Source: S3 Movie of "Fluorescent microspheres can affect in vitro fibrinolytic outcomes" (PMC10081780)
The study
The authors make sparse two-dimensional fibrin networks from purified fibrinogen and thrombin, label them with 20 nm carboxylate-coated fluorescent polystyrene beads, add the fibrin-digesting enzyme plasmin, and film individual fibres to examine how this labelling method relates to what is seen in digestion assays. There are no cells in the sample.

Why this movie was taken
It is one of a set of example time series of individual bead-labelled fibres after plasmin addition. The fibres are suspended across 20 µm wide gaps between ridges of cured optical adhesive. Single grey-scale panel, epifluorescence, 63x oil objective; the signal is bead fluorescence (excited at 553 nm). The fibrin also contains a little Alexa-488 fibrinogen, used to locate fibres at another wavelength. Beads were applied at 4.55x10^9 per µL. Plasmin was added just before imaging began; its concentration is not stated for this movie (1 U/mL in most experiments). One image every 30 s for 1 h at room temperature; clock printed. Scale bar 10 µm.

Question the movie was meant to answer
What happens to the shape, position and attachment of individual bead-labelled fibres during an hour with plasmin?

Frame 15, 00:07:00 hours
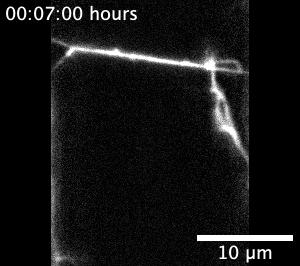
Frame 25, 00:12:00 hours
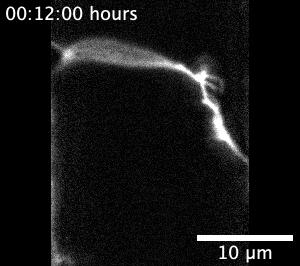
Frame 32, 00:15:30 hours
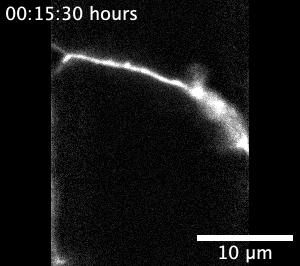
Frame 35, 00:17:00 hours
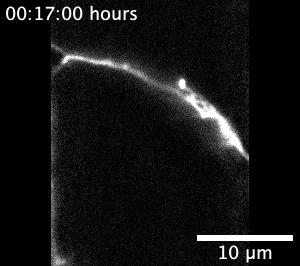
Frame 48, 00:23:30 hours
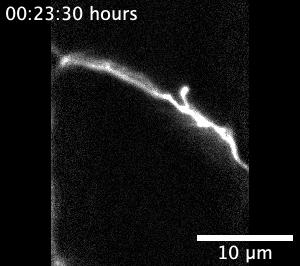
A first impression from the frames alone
A severed fibre is captured by its neighbour and becomes the only load path across the gap. Seen: the lower fibre parts at about 4:30, pivots on its remaining anchor, meets the upper node by 6:00–6:30 and stays attached. After the upper fibre's last direct branch leaves the ridge (11:00–11:30), the new contact connects the two halves until 60:00. Known: cleaved fibrin fibres have been reported to aggregate. Inference: a contact made after cutting can restore connectivity across a gap that would otherwise open, so counting cut fibres would overestimate loss of network continuity. The bond may be fibrin–fibrin, plasmin-exposed sites or bead bridging.

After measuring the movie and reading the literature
Cut fibrin fibre sticks to neighbour, spanning gap
In one filmed event, a bead-coated fibrin fibre cut by plasmin swings onto its neighbour and stays joined, so when the neighbour is cut from the same ridge five minutes later the pair still spans the gap; the paper already describes, draws and counts this as "bundling".

The event is real, and it is one event. Two bead-labelled fibrin fibres start separate across the gap. The lower one is cut near the left ridge between 4:00 and 4:30, pivots on its right anchor, and by 6:00 crosses the upper fibre at its right-hand node. A short knob remains beyond the crossing to the end. Before the swing, the band between the fibres is at background.

The upper fibre's last visible right-hand branch disappears between frames 23 and 24 (11:00-11:30). Its corridor falls from 65-143 grey levels above background to near noise. Until then two strands reach the right ridge; afterwards only one does, in 98 of 98 frames and in frame averages. The left node and the lower fibre's right anchor form one object in 109 of 109 frames from contact on, and in 0 of 12 before. Drift is under 1 px and no frames repeat.

In S4 a fibre freed from one ridge waves a loose tip through the gap, and in S1 a cut fibre collapses. The upper fibre does neither, which argues against mere overlap in projection. No other movie opened has a second free fibre, so capture could not be re-tested.

"Load path" goes beyond the data. The bridge is the only visible link, but its left arm goes slack (2.2-2.7 um blur late, against 0.83 um before) and force was not measured. Unlabelled fibrin is invisible, and the connectivity test missed dim branches in early frames. Entanglement at the node is possible.

The source paper settles novelty. S3 is its "Bundling movie". The Results describe a fragment joining an uncleaved fibre and the ends of two cleaved fibres sticking together, and count each as one fibre. Fig 4 counts 98 bundled among 363 uncleaved fibres. Fig 8C draws two neighbours, cut at ridges, bundled into one fibre across the gap. The Discussion says bundling increases structural integrity. The reader's warning about counting is thus already met. Earlier papers also note that cleaved fibres bundle or aggregate.

The bond is not identified. In the paper 14 of 455 bead-free fibres bundled and none persisted, which favours a bead contribution, although that control used much less plasmin.

What is left is the order: capture precedes the captor's own cut by about five minutes, while the Fig 1c legend, citing this movie, calls the partner "intact". That is a footnote from one event.

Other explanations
1. Overlap in projection (about 3%). Against: the upper fibre neither swings free nor collapses after 11:30 and the two stay joined for 98 frames. A z-stack is lacking. 2. A hidden unlabelled strand to the right ridge (about 4%). Against: corridor at background, no second strand in 98 of 98 frames or in frame averages. Not excluded, because only beads are imaged. 3. The fibres were already linked by an unseen strand that reeled the lower one in (about 10%, compatible with bundling). For: it goes straight to the node, and the Fig 1c pair has a visible link. Against: nothing visible in the band beforehand; the S4 fibre swings without a partner. 4. Hooking or entanglement at the node rather than adhesion (about 15%, compatible with bundling): the knob and the loop at the crossing allow it. 5. Bond chemistry (knob-hole, plasmin-exposed sites, beads): not separable here.

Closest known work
Nearest: PMC10081780 (source, opened): same movie, same phenomenon, counts and cartoon. Left over: only the order of the two cuts. PMC4340865 (opened by keyword): same suspended bead-labelled fibre assay; says cleaved fibres have been observed to aggregate into thicker fibres and cites confocal work on transected fibres bundling; no captured fibre becoming the remaining link in the passages read. PMC5467299 (opened by keyword): review saying cleaved fibres are often observed to bundle before further degradation. PMC10830469 (opened by keyword): only lateral aggregation in polymerisation, not relevant. Source refs 8, 14 and 15 (dense networks, 3-D gels) were not opened; known only through the source's account.

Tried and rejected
Projection-only crossing; a direct strand in the corridor; any second strand reaching the right ridge; duplicated frames, drift and brightness change; a visible link before contact. An earlier thought that the node's later travel argues against a hidden strand was dropped: the travel was not tracked. Length and width of the bright segment varied with focus and saturation and were not used. Searches for re-adhesion after cutting found no closer paper.

